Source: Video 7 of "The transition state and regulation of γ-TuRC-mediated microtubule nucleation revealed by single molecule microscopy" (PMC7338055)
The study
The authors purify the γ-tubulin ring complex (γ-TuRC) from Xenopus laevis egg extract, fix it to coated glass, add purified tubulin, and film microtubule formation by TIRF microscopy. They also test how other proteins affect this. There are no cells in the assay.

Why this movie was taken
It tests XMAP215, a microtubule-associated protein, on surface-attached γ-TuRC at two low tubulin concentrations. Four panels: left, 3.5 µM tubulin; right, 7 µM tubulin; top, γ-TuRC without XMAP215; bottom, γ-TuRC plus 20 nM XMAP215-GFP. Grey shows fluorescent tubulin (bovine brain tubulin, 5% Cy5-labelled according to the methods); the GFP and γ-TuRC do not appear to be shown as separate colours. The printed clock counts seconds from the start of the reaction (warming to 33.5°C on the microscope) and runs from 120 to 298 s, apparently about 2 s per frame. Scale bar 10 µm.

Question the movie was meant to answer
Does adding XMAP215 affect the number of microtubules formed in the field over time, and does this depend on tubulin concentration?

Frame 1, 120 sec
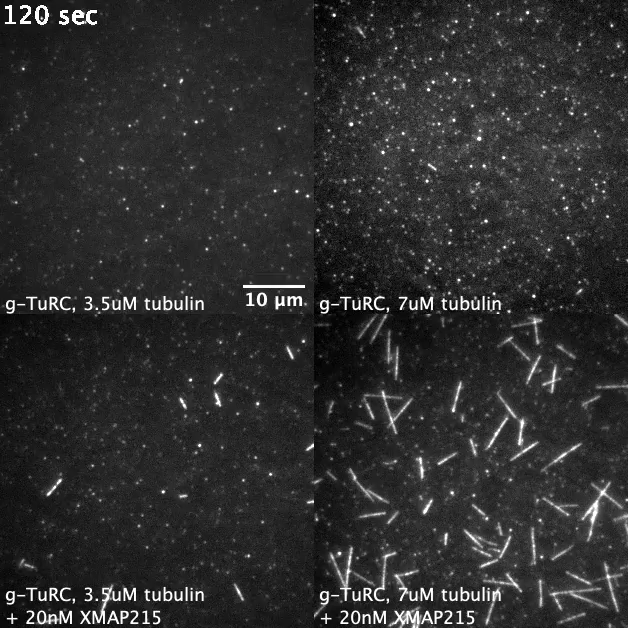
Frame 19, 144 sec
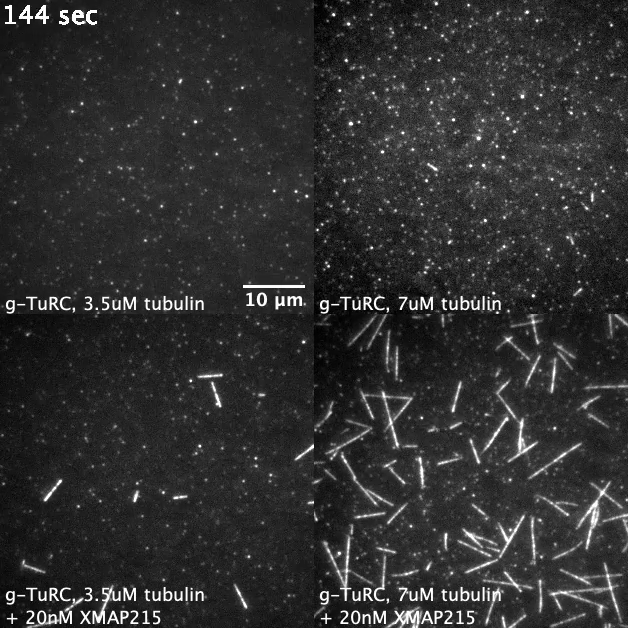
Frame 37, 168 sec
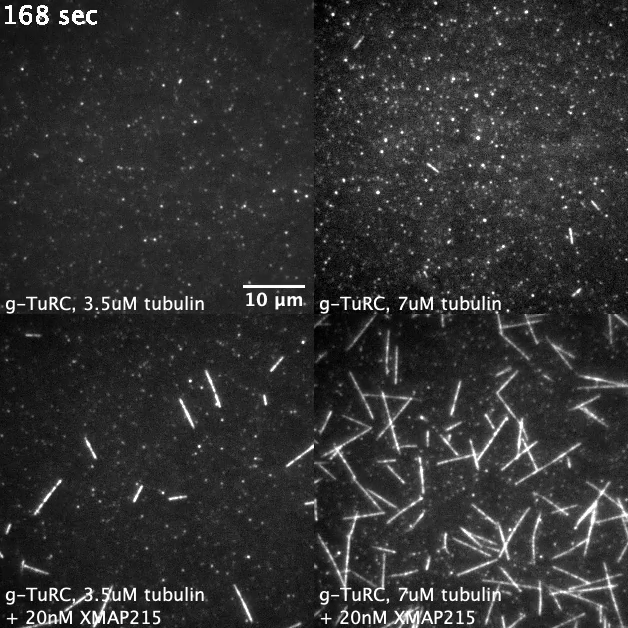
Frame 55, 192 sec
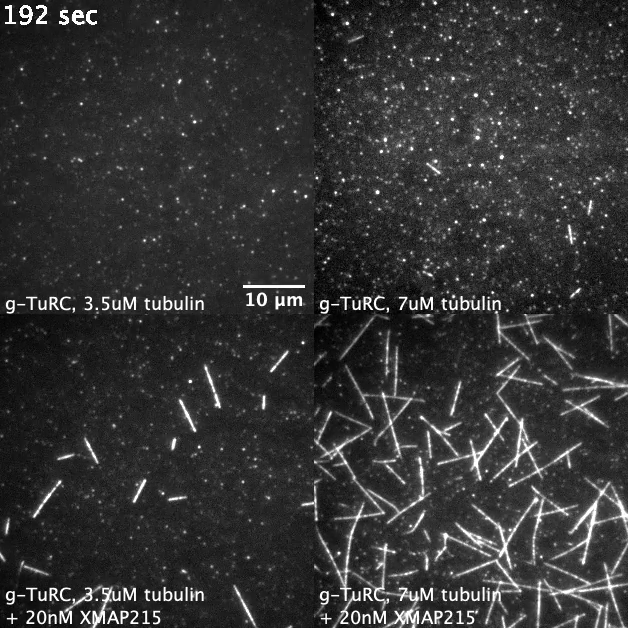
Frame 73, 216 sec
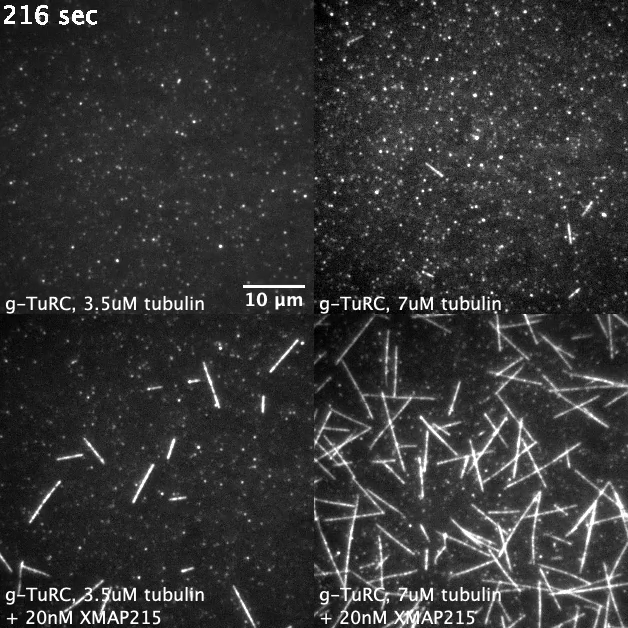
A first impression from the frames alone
One surface site may make microtubules repeatedly. Frames: a short microtubule at this site at 120 s is gone by 124 s. One about 3 µm long is there by 150 s. It grows from one end, then shrinks away by about 206 s. From about 250–262 s a new stub lengthens within roughly 1 µm of the end that had stayed fixed. The notes treat the 150 s return as a swing back and the late stub as an unrelated start. Inference: a γ-TuRC left on the glass after catastrophe may nucleate again tens of seconds later. If so, depolymerisation does not use up the template, and microtubule counts and counts of active γ-TuRCs differ. A second γ-TuRC close by is the main alternative.

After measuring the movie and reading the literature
One glass-bound site grew a second microtubule
In one event, a microtubule anchored at a spot on the glass collapsed back to that spot, and within about ten seconds tubulin built up there again and a second microtubule grew from the same point in a new direction, although a tiny leftover stub cannot be excluded as its seed.

In this assay γ-TuRC, the template for new microtubules, is fixed to glass and fluorescent tubulin shows what grows from it. Did one site in the 3.5 µM tubulin plus XMAP215 panel make microtubules more than once? The decisive tests are missing: γ-TuRC is not shown, a stub under about 0.2 µm cannot be resolved, and there is one event among six inspected losses.

The site gave two microtubules at most, not three. At 120 s a short microtubule is present; by 122-126 s it is a spot with a fading tail, the spot remains, and at 148 s a 4 µm microtubule is there within one 2 s step, on the same axis and base. Growth cannot do that, but one tethered microtubule growing while tilted out of the illuminated layer can. The original notes, which called this a swing, were right.

The second return is different. After reaching 5.85 µm the microtubule shrinks at 1.1-1.3 µm/s with a sharp, fully bright front, and only a dim spot is left at 206 s. The spot brightens, unevenly, from about 206-214 s and from about 246 s is a lengthening microtubule on a new axis. Its position matches the earlier base spot to about 20 nm, within the scatter of 93 static puncta. The restart is closer and earlier than the first reader described.

Several measurements cut against simple re-nucleation. The residual spot equals roughly 0.17 µm of lattice, while two other loss sites fell to background, so regrowth from a stub is a serious rival. The new microtubule also grows more slowly (about 0.020 against 0.056 µm/s), which a second complex in the same spot might explain. In favour, the spot was equally bright while the first microtubule was tilted away, and many unrelated puncta are as bright. I put re-nucleation at about 0.45, rescue at about 0.38. The role of γ-TuRC and XMAP215 in this event is untested.

The other five losses did not restart at their origin during the 68-166 s left. Candidates inspected elsewhere were swings, artefacts or static puncta; most were not inspected, and no rate can be given.

The passages read in the source paper do not mention it; the figures of this experiment show counts and single nucleations. The phenomenon is nevertheless published. PMC10940162, with labelled human γ-TuC, quantifies re-nucleation after depolymerisation and states that chTOG, the human XMAP215, potentiates repeated nucleation from the same γ-TuC. This is a single unlabelled possible Xenopus example, useful mainly as a caution that microtubule counts need not equal counts of active γ-TuRCs.

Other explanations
Rescue from a stub (about 0.38). For: the floor after collapse (815-866 at 206 and 212 s) equals about 0.17 µm of lattice at 4,915 per µm (approximate, display nearly clips); origins D and E fell to background after loss; the spot never disappears and brightens within about 8 s. Against: the floor matches the base spot at 128-146 s (about 730-1120), when the MT was tilted away, so it may be a permanent tubulin spot; many unrelated puncta are as bright (90th percentile about 960-1840). Not separable here.
Second γ-TuRC or cluster (about 0.12 with aggregate). For: video 2 shows a dense carpet with apparent clusters; γ-TuRC is not imaged here; the new MT has another axis and slower growth (about 0.020 against 0.056 µm/s). Against: about 20 nm offset. If about 10 new starts (a rough visual count) fell at random in 2,140 µm2 after 206 s, the chance of one within 0.1 µm of a given site is about 1.5e-4, about 1e-3 over six sites. This does not exclude a cluster below the diffraction limit.
MT swung up instead of shrinking at 200-206 s (<0.03). Against: a sharp retreating front at full brightness, and the next MT is short with a visible free end.
Drift, splicing: excluded by 93 static puncta and by the frame-repeat check.
Tubulin aggregate as nucleator: a bright punctum at panel (67,189) also starts an MT at about 202 s, so this cannot be told from a γ-TuRC.

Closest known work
PMC10940162 (2024, opened): reconstitution with labelled γ-TuC. It quantifies re-nucleation after depolymerisation from the same γ-TuC (Fig. 2f, Supplementary Video 1), strongly increased by CDK5RAP2, and states that chTOG, the human homologue of XMAP215, "potentiated repeated microtubule nucleation from the same γ-TuC". chTOG also raised growth rate and catastrophe frequency. Same: the phenomenon and the cofactor family. Differs: human γ-TuC and chTOG at 17.5 µM tubulin, against Xenopus γ-TuRC and XMAP215 at 3.5 µM; label and many events there, no label and one event here. What is left as new: at most the species and low tubulin, unproven.
PMC7280788 (2020, opened by word search): single human γTuRC with chTOG; no re-nucleation passage found.
PMC9930161 (not opened): abstract only, γ-TuRC stays on a nucleated MT for tens of minutes.

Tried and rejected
(a) Three nucleations at one site: rejected, the 120-148 s gap is a swing. (b) Swinging as the cause of the 200-206 s loss: rejected from the kymograph. (c) Other loss sites in the panel, all against a general rule: A (lost about 162 s), C (186 s), D (230 s), E (132 s) and F (208 s) showed no restart at their origins in the 68-166 s left (disc traces for A, C, D, E). Some, notably E, could be detachments; an automatic return at E (168 s) is a neighbouring MT growing into the box. Losses at the panel edge (135,308), (190,307) and at (256,32) were not followed. (d) Automatic loss search in videos 2 and 3 and the 7 µM no-XMAP215 panel: the same search found the target as positive control; the inspected candidates were swings, artefacts or static puncta, and most of the rest were not inspected. (e) The 7 µM + XMAP215 panel is too dense. (f) Not run: γ-TuRC overlay (no channel), many-field chance test.

